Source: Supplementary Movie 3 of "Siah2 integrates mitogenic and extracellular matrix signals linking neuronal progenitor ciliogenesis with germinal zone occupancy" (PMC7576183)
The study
The authors study granule neuron progenitors (GNPs) of the early postnatal mouse cerebellum, how they respond to the mitogen Sonic hedgehog (Shh), and what the Ras pathway and the ubiquitin ligase Siah2 do in this.

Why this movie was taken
It belongs to a live assay of the primary cilium around cell division (Movies 2-5). Cells isolated from P7 wild-type mouse cerebella were nucleofected with Venus-tagged Arl13b (cilium marker, apparently green), Kusabira orange-tagged geminin fragment (FUCCI marker of S-G2-M, apparently red) and nuclear BFP-tagged shRNA (apparently blue), then cultured overnight. Cells with all three were tracked by confocal imaging every 7 min for 14 h. The conditions were control shRNA without or with Shh-N, and Ras (H+N) or Siah2 shRNA with Shh-N; which one this file shows is not stated. Clock h:min:s; scale bar 10 µm. The first and last frames seem to show different fields, so the file may join several clips, with the clock restarting.

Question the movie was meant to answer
What happens to the primary cilium as a progenitor divides, and does either daughter cell have one afterwards?

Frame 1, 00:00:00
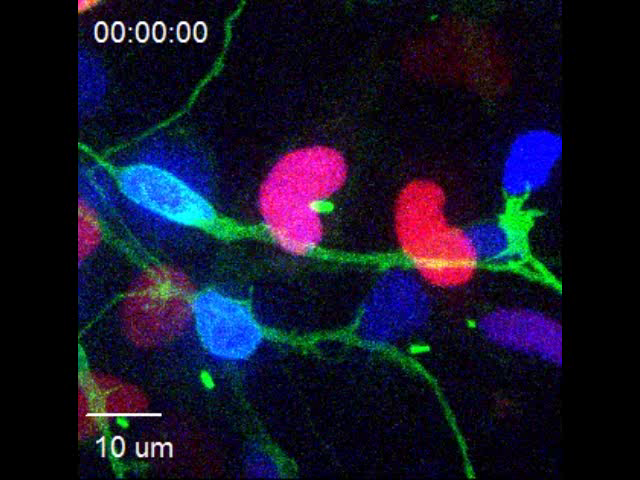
Granule neuron progenitors of the early postnatal cerebellum divide in response to Shh, which they sense through the primary cilium: Shh relieves Patched's inhibition of Smoothened, which accumulates in the cilium and activates Gli transcription factors. The cilium grows from the mother centriole, the same organelle that helps organise a spindle pole. In many cell types it is therefore resorbed or shed around mitosis, and a daughter must rebuild one to regain full Shh sensitivity. This experiment asks whether that happens here, and in which daughter.

The progenitor near the centre carries all three markers. Its geminin reporter, which APC/C destroys from late mitosis through G1, fills a smooth, intact nucleus, so the cell is in S or G2 and has not entered mitosis. It is still ciliated: Arl13b marks a rod about 3 µm long seated in the notch of the kidney-shaped nucleus, probably where the centrosome lies. A neighbouring geminin-rich nucleus is similarly bent but has little shRNA reporter and no obvious cilium.

Several geminin-negative cells extend long processes with Arl13b spread through soma and neurite, probably from overexpression; they may be differentiating granule neurons. Other short Arl13b rods cannot yet be assigned to cells.

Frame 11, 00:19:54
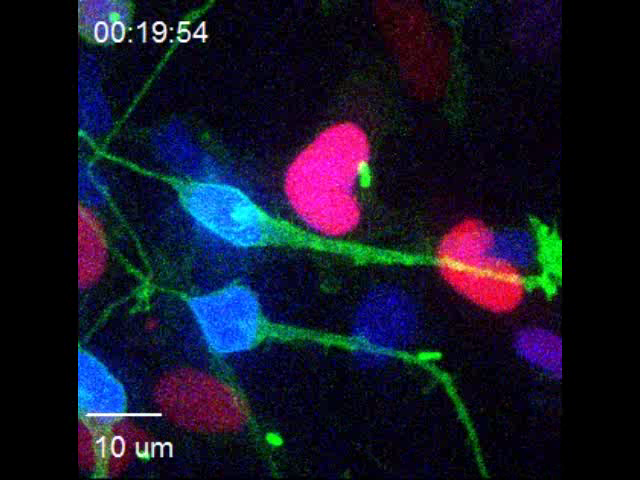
The progenitor is still in S or G2 and keeps its cilium while the cell moves. Geminin still fills a smooth, intact nucleus, so APC/C has not begun to clear it and mitosis has not started. The Arl13b rod shrinks to a dot at about 5 and 10 minutes, then looks like a rod again by 15. That recovery fits a cilium swinging end-on better than resorption and regrowth. It stays by the nuclear notch throughout, as expected if it is anchored to the centrosome there.

The surrounding cells are motile. The upper process-bearing soma advances roughly 8 µm along its own process while the lower soma barely moves, so stage drift alone cannot explain it. This resembles the soma translocation of migrating granule neurons, in which cytoskeletal motors move the nucleus. The geminin-rich neighbour shifts and bends, but stays in S-G2. Another short Arl13b rod travels about 12 µm, broadly alongside a dim geminin nucleus, which is probably its owner.

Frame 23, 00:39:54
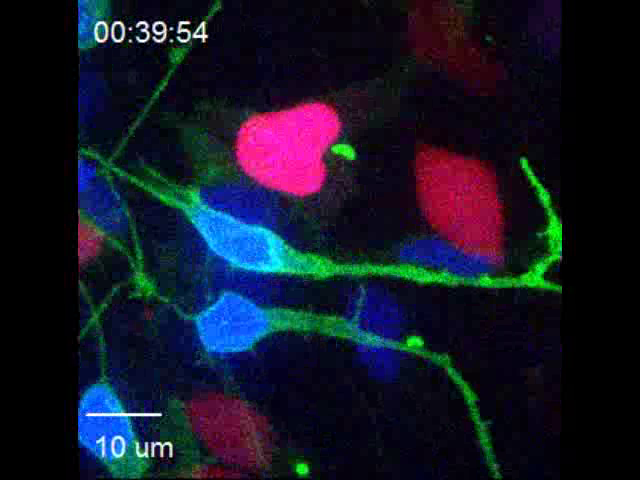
The geminin-rich neighbour has probably just entered mitosis. Its deeply bent nucleus was compact five minutes ago; now its geminin spreads more dimly through a larger, pointed area resembling a whole cell body. Nuclear envelope breakdown would cause this by releasing the reporter into the cytoplasm before APC/C destroys it, although a flattened nucleus is possible. With no obvious cilium beforehand, this cell cannot show what happens to one.

The tracked progenitor remains in S or G2, with geminin confined to a sharp-edged nucleus. Its Arl13b rod pivots through roughly a right angle and finally looks bent, but stays about 3 µm long at the notch. The rod swings without being resorbed, so the cell probably keeps its Shh-sensing compartment.

The dim geminin nucleus and its nearby cilium move together by about 5 µm, strengthening their pairing. The upper process-bearing soma keeps advancing, and a compact, spiky protrusion on its process becomes a longer branch, probably by actin-driven outgrowth.

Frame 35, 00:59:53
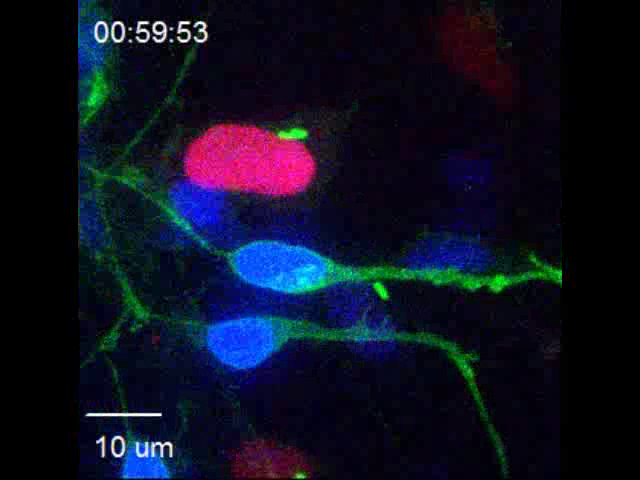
The neighbouring progenitor completes most of mitosis here, confirming that its envelope had broken down by 39:54. Its geminin-filled outline rounds into a sphere by 44:54 and stays round at 49:54, as actomyosin tension produces in mitotic cells. By 54:54 the reporter has dimmed sharply and the cell is elongated with a narrower end, probably anaphase or early cytokinesis. By 59:53 geminin is undetectable, as expected once APC/C targets it for destruction. A faint shRNA-reporter patch remains there, possibly a daughter nucleus, but I cannot separate two daughters.

The tracked progenitor stays in S or G2, with sharply bounded geminin. Its nucleus loses the notch and becomes a smooth oval while shifting about 5 µm, opposite to the upper soma. The cilium, still 3–4 µm long, crosses over the nucleus and ends along its edge, so the centrosome has probably moved as the nucleus reshaped.

A geminin-negative nucleus travels about 10 µm along the upper cell's trailing process, perhaps using it as a track.

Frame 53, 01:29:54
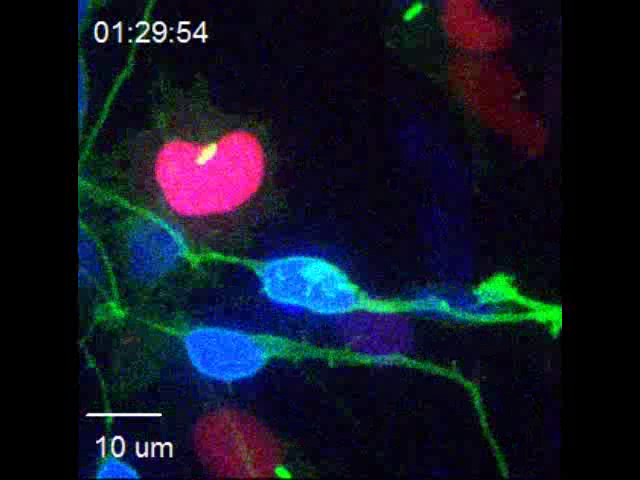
The tracked progenitor is still in S or G2, and its nucleus folds again around the cilium base. The elongated oval rounds up by 01:04:54, dents beside the cilium by 01:09:54 and is deeply notched by 01:14:55. The cilium keeps its length and pivots from outside the notch to lie over the nucleus, where its paler signal probably reflects overlap with geminin. The notch following the cilium suggests that centrosomal microtubules and their motors indent the envelope. This cell was also notched at the start, so notching does not time mitosis. Geminin stays sharply nuclear, so the envelope is intact.

A second nucleus, between the two process-bearing cells, starts to accumulate geminin: it was geminin-negative at the start, is barely above background at 00:59:53 and is clearly positive by 01:14:55. It has probably just switched off APC/C-Cdh1 and entered S phase. A rod of about 2 µm lies beside it at 00:59:53 and 01:04:54 before the upper soma hides it, so this cell probably crosses G1/S with its cilium.

Another geminin-negative nucleus travels some 13 µm by 01:19:54, then passes behind the upper soma, supporting migration along the process. That cell's leading branch spreads into a growth-cone-like fan by 01:24:54, then compacts.

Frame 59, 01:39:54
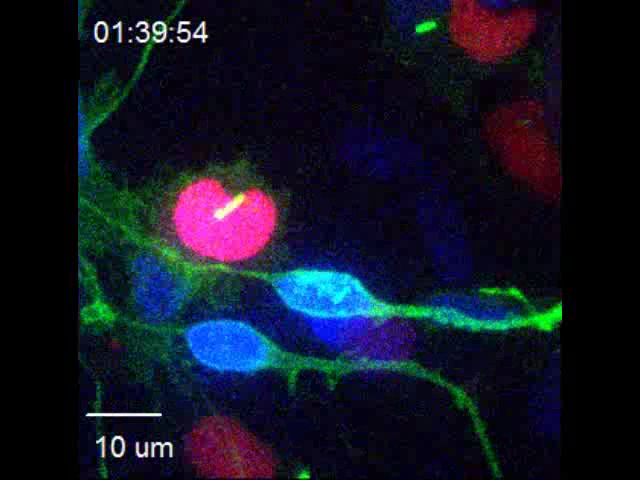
The tracked progenitor is migrating with its cilium intact, still in S or G2. Geminin fills the nucleus to a sharp edge with no cytoplasmic leak, so the envelope has not broken down. The nucleus travels about 6 µm until it abuts the upper cell's trailing process. The lower soma barely moves, so this is real movement, possibly guided by contact with the process.

The cilium swings by about 45° and then back, staying in the nuclear notch, and its apparent length rises from about 3 to 4–5 µm. It probably now lies flatter in the image plane, although growth is possible; either way, resorption has not begun.

The upper cell's leading-branch fan thins to a fine filament, as expected when a growth cone retracts its actin-rich protrusions. The lower cell meanwhile puts out several short, filopodium-like spikes along its process by 01:34:54, with two still clear at 01:39:54. A geminin-negative nucleus emerges beneath the upper soma, probably the one that passed behind it.

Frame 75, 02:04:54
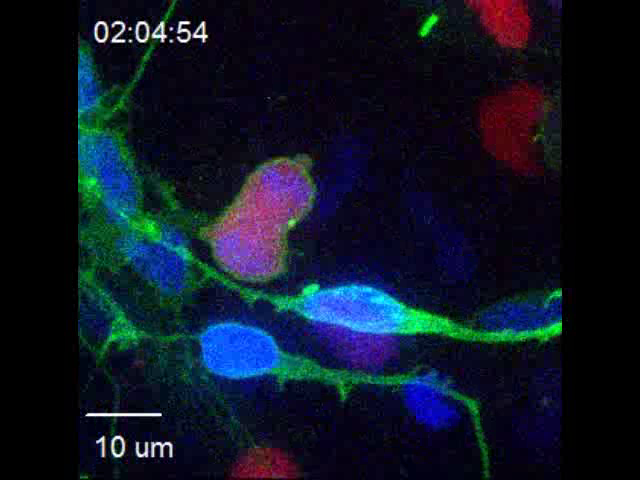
The tracked progenitor goes through mitosis and its cilium collapses at entry. By 01:44:54 geminin fills the whole cell, so the envelope has broken down, and the 4–5 µm Arl13b rod is already a spot of about 1 µm. The earlier brief dot looked like tilt, but this one stays small for four time points and is faint by 01:59:54, while the dim geminin cell nearby keeps its rod. That argues for real shortening, with a remnant perhaps still on the mother centriole. Losing it within about 5 minutes could mean fast resorption, shedding or internalisation; the frames cannot separate these.

The cell rounds, briefly blebs, and by 02:04:54 is elongated and waisted. Geminin has dropped sharply, consistent with APC/C activation, and the shRNA reporter is concentrating at both ends, probably by import into re-forming daughter nuclei. A small Arl13b spot now lies at the waist: either the remnant or furrow membrane, so not yet evidence of a daughter's cilium.

A geminin-negative nucleus crosses about 15 µm to the lower cell's process.

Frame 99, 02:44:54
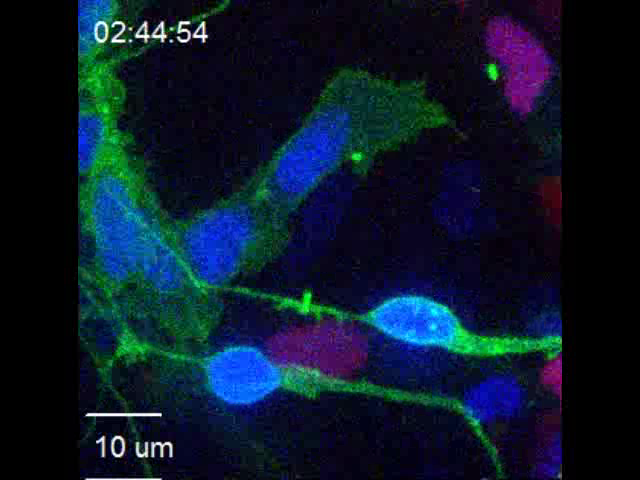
The progenitor completes its division, and the daughters inherit Arl13b unequally. By 02:09:54 the furrow has split it into two round cells with geminin nearly gone, and an Arl13b spot sits at the narrow junction, where a midbody would form. From 02:19:54 a compact, roughly 1 µm spot lies over or beside the nucleus of the daughter farther from the upper process-bearing cell. Its sister shows no comparable spot beside its nucleus.

The spot could be a ciliary remnant kept on the mother centriole, a new short cilium, or inherited midbody material. It stays with the nucleus and leads it by 02:44:54, which fits a centrosome-associated structure, but it has not lengthened into a rod. An asymmetric cilium is therefore plausible, not proven.

That daughter blebs, extends a protrusion by 02:24:54, then spreads it into a lamellipodium-like fan, probably by actin polymerisation. Its nucleus elongates behind the fan, and the sister nuclei separate from about 9 to 17 µm. Abscission cannot be judged. Two geminin-positive neighbours have rods nearby, so cilium loss tracks mitosis, not fading label.

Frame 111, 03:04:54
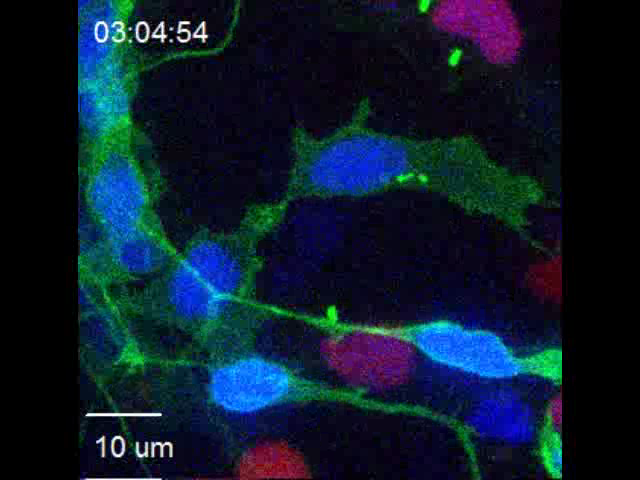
The daughter that inherited the Arl13b spot may be starting to rebuild a primary cilium, while its sister still shows no lasting spot. A smaller second spot appears beside the first by 02:49:54, and the pair travels at the front edge of the nucleus. At 03:04:54 the spot nearer the nucleus looks like a rod of about 2 µm, roughly 55 minutes after the furrow closed. A remnant kept on the mother centriole could seed such early regrowth; the second spot may be a vesicle or ciliary fragment. The rod shape is seen at one time point only, so tilt or a third spot fused with the first would look the same, and regrowth is not yet shown. Midbody origin is less likely, since the connection to the sister lies behind the nucleus. Beside the sister's nucleus a very faint dot shows at 02:59:54 and is gone five minutes later.

The daughter with the spot also migrates away. Its leading fan narrows and turns, its nucleus follows, and the sister nuclei separate from about 17 to 25 µm. The cytoplasm between them thins to a narrow neck, so abscission is uncertain. The sister stays against the upper cell's trailing process. Geminin remains undetectable in both, consistent with G1.

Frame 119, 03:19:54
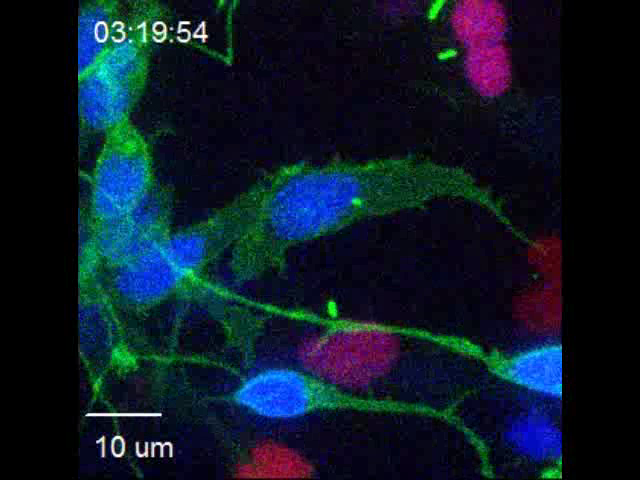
The daughter with the Arl13b spot shows no sustained cilium growth here. Its 2 µm rod is a shorter body of about 1.3 µm by 03:09:55, still with the second spot, and a single bright spot remains at 03:14:54 and 03:19:54. The two may have merged or overlapped in projection, or the rod may have tilted. The spot stays at the nucleus's front edge even as the nucleus moves back, supporting attachment to the centrosome. The sister shows no comparable spot.

Migration stalls in this daughter: its leading fan collapses to a thin, tapering process while a broad rear lamella spreads toward the sister, probably as actin protrusion weakens in front. A second nuclear patch beside the sister, either a lobe or a neighbour, makes their spacing uncertain.

The upper soma advances about 11 µm, drawing out its trailing process. A distant geminin-rich nucleus, bent at 03:04:54 and elongated at 03:14:54, is pinched into two lobes by 03:19:54. It remains one nucleus in S or G2: its outline is continuous, geminin persists, and one rod of about 2.5 µm sits beside the constriction, so the pinch is another case of a nucleus indenting near its cilium rather than a division.

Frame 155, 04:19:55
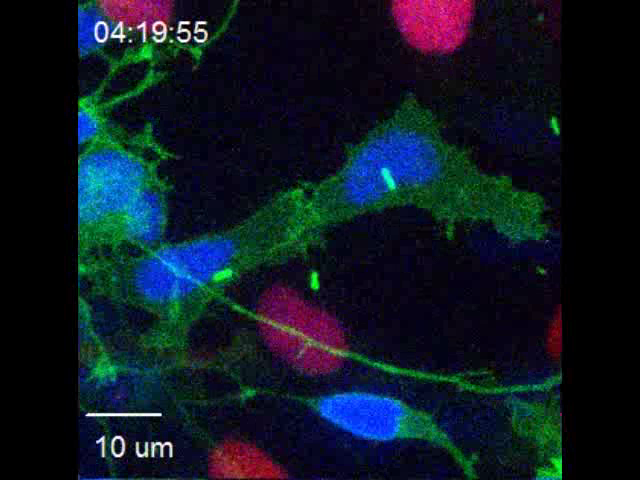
Both daughters now build primary cilia, so the asymmetry is mainly in timing. In the daughter that kept the Arl13b spot, growth is sustained: the spot of about 1.3 µm lengthens to about 2.5 µm by 03:44:54 and remains a rod of about 3 µm from 03:59:54, too progressive to be tilt alone. The sister gains a perinuclear spot by 03:24:54, about an hour after the first daughter's, and it becomes a rod of about 2 µm by 03:59:54 and stays near 2 to 2.5 µm at 04:19:55. It keeps to her nucleus, though a crowded neighbour could own it. Geminin remains undetectable in both, consistent with G1 reciliation restoring Shh sensing. In cultured cells, the daughter inheriting the older mother centriole ciliates first, and mouse neuroepithelial sisters also ciliate one before the other (PMC3491994); centriole age therefore probably explains the lead here, though this movie does not label it.

The leading daughter resumes migrating, spreading a new front as the nuclei separate to about 31 µm. Their cytoplasm still appears connected, so abscission remains unresolved.

The distant two-lobed geminin nucleus relaxes to a single oval, so that pinch was reversible.

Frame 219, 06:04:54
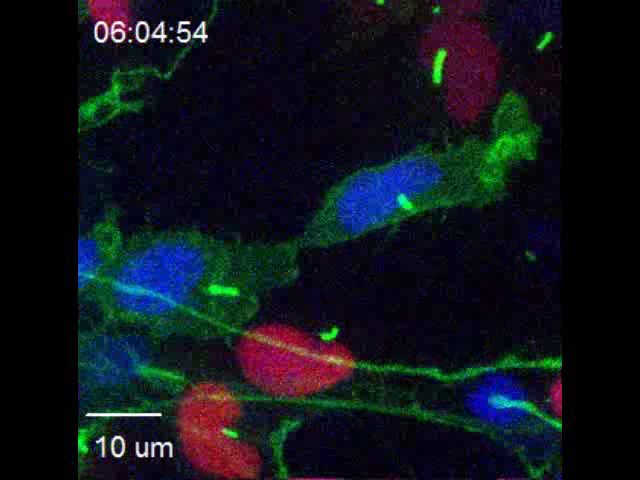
Both daughters keep their cilia through G1, nearly four hours after the furrow closed, and the late starter has caught up. The sister's Arl13b rod lengthens from about 2.5 µm to 3 µm by 05:00 and 4 µm at the end while swinging through several angles. It follows her nucleus and lies within her own cytoplasm even after the crowding upper soma has moved out of view, so it is very probably hers. The first daughter's rod pivots over the nucleus at about 3–4 µm, and its final length near 2 µm is probably tilt. Geminin has not clearly risen in either, so neither has visibly re-entered S phase.

The first daughter's migration stalls: the nuclei stay about 27–33 µm apart, and her front fan contracts into a ruffled knot. Their cytoplasm, still broadly apposed at times, now meets only at a tapered tail, so they may be separate cells.

The neighbour that began accumulating geminin in the first hours is now bright, probably advancing through S–G2, yet keeps a cilium of 2–3 µm. Another geminin-rich nucleus folds deeply around a rod of about 2 µm below the process bundle, repeating the earlier notch.

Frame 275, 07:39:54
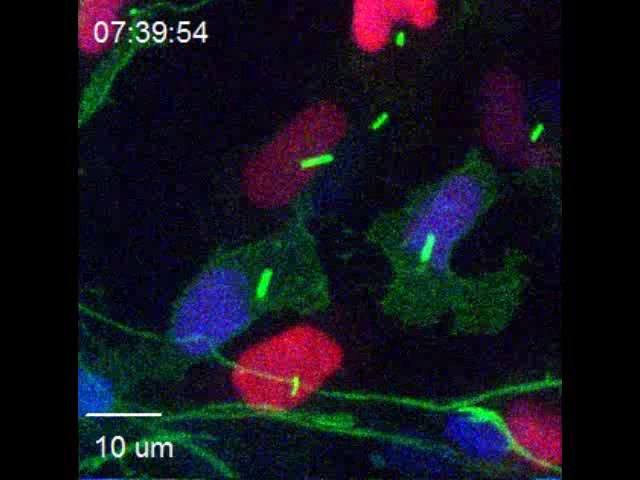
A second ciliated progenitor divides and loses its cilium. The geminin-rich nucleus folded around its rod below the process bundle still holds a short rod, about 1.5 µm, at 06:19:53. At 06:24:54 its geminin drops by about a third and fills a round cell, as envelope breakdown would produce, and only a spot of 1 µm or less remains until 06:49:54. By 06:54:54 geminin is gone, consistent with APC/C activation. The spot persists through mitosis, so some Arl13b structure is probably retained.

Both tracked daughters leave G1 with cilia intact, but not quite together. Geminin rises in the first daughter's nucleus from about 06:20 and in her sister's from about 06:50, a lead of roughly half an hour for the daughter that ciliated first; by 07:39:54 both are clear. The reporter accumulates once APC/C-Cdh1 is switched off, so both have probably crossed G1/S and remain cycling progenitors. Their rods of about 4 µm show that S-phase entry needs no cilium loss here.

The first daughter moves away until the nuclei are over 40 µm apart, then returns to about 33 µm. Her cilium swings behind the nucleus by 06:49:54, before the nucleus moves back, so centrosome repositioning may help redirect migration. A gap now separates their main cytoplasm, so abscission is very probably complete.

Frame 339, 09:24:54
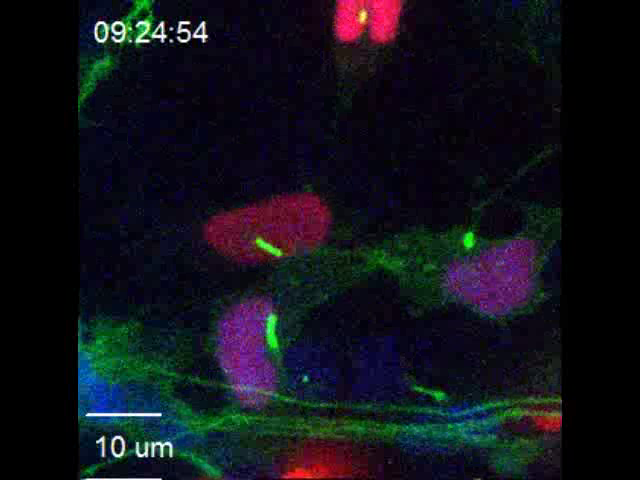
A third ciliated progenitor repeats the mitotic cilium loss. It is the neighbour beside the process bundle that began accumulating geminin at about one hour, so it took about 7.7 hours from S-phase entry to mitosis. It keeps a roughly 2 µm Arl13b rod up to 08:39:54. At 08:44:54 geminin begins to spill beyond the nuclear edge, as envelope breakdown would produce, and a short rod is still there; at 08:49:54 the cell is round and the rod is a spot of about 1 µm. The cilium thus lasts until breakdown and collapses within about 5 minutes of it. The spot stays small through 09:14:54, so tilt is unlikely. At 09:19:54 two dim nuclear areas lie side by side with residual geminin, two daughters after APC/C activation, and the spot lies beside one without lengthening.

Both tracked daughters strengthen their geminin signal to similar levels by 08:20, supporting S-phase entry with cilia present. Both rods reach about 5 µm around 08:30. The sister's stays near that length; the first daughter's shortens to about 2 µm over the last three time points, by tilt or partial resorption. Their nuclei end about 35 µm apart. Their cytoplasm meets again through broad extensions, which could be renewed contact after abscission.

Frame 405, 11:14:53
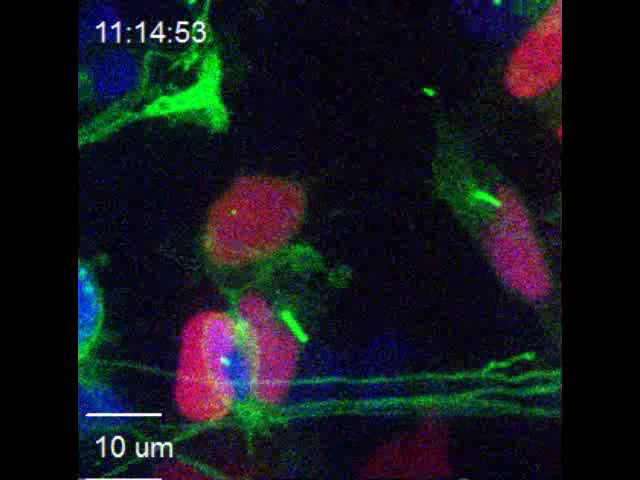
A fourth ciliated progenitor has just entered mitosis and lost its cilium. The geminin-rich cell above the sister daughter keeps an Arl13b rod of about 4 µm, swinging over an elongated nucleus that becomes more compact by 11:04:54. At 11:09:54 geminin spills into a pointed, cell-shaped outline, so the envelope has broken down, yet a rod of nearly 3 µm is still present. At 11:14:53 the cell is rounder and only a spot of about 0.5 µm remains. As in the third progenitor, the cilium outlasts envelope breakdown briefly and then collapses within 5 minutes.

After the third progenitor's division, the Arl13b spot beside the faint daughter nuclei persists to about 10:04:54 without becoming a rod, then is lost among the processes; neither daughter shows a cilium in that time.

Both tracked daughters remain ciliated as geminin keeps rising, consistent with S phase. The first daughter's rod returns to about 3.5 µm at 09:29:54, dips near 2 µm from 09:34:54 to 09:44:54 and is about 4 µm again by 09:49:54, as repeated tilting would give. Their cytoplasmic contact opens by 09:44:54, favouring completed abscission. A geminin-negative cell, its nucleus narrowing, squeezes between the sister and an arriving geminin-rich cell, probably during migration along the process bundle.

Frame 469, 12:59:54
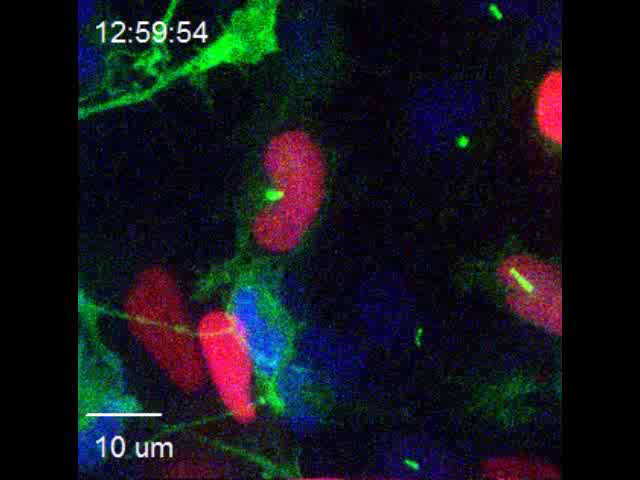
The fourth ciliated progenitor completes mitosis, confirming that its cilium loss at 11:14:53 marked entry. From 11:19:53 it is rounded, with geminin throughout the cell and neither rod nor spot. By 11:49:54 geminin is undetectable, as expected after APC/C activation, and two faint shRNA-reporter nuclei lie about 9 µm apart. Neither shows a clear cilium by 12:09:54, and both become too faint to follow.

Both tracked daughters stay in S or G2, with geminin sharply nuclear and cilia present. The sister, whose cilium appeared second, slips past the geminin-negative cell and migrates about 20 µm into the space left by the division. Her nucleus bends into a deep U around the cilium base, the mother's earlier notch again, probably through centrosomal microtubules. Her rod, 4–5 µm long, looks hooked at 12:09:54 and is only about 2 µm at the end, which tilt could explain. The first daughter, farther along, swings her rod over her nucleus at 2–4 µm.

A neighbouring growth cone collapses to a club by 12:24:54, then spreads and advances again.

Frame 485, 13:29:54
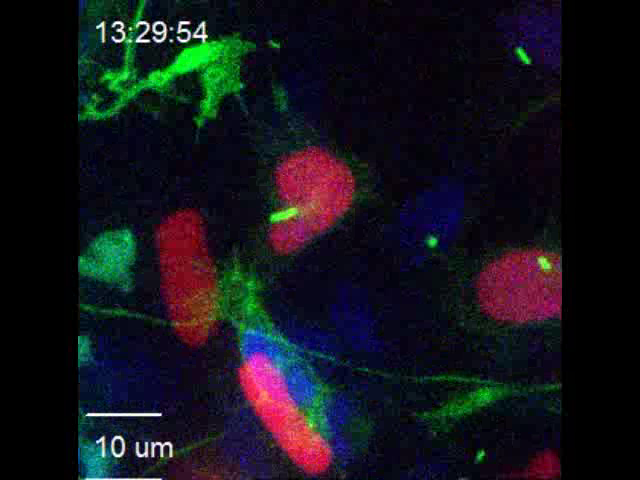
Both tracked daughters remain ciliated in S or G2, with geminin still sharply nuclear, so neither has entered mitosis. The sister's rod recovers from about 2 to 4 µm in the deep nuclear fold, supporting tilt as the cause of its earlier shortness. The first daughter's rod falls from nearly 4 to about 2 µm over the last 10 minutes as its nucleus rounds up. That could be tilt or early resorption, but the intact nucleus and remaining rod do not match the collapse to a spot seen once envelopes break down.

A faint, geminin-negative shRNA-reporter nucleus moves about 14 µm with an Arl13b spot near 1 µm. It entered from beyond the field at 11:54:54, so it is not a daughter of the fourth division, and its spot has not lengthened in about an hour and a half. It is probably a short cilium or remnant in a G1 or differentiating cell.

The brightest geminin nucleus elongates and slides about 10 µm beside a geminin-negative cell, while the dim geminin nucleus moves the opposite way, so these cells are migrating rather than drifting. The geminin-negative cell's lamella spreads over the dim nucleus, then contracts to a spiky tail.

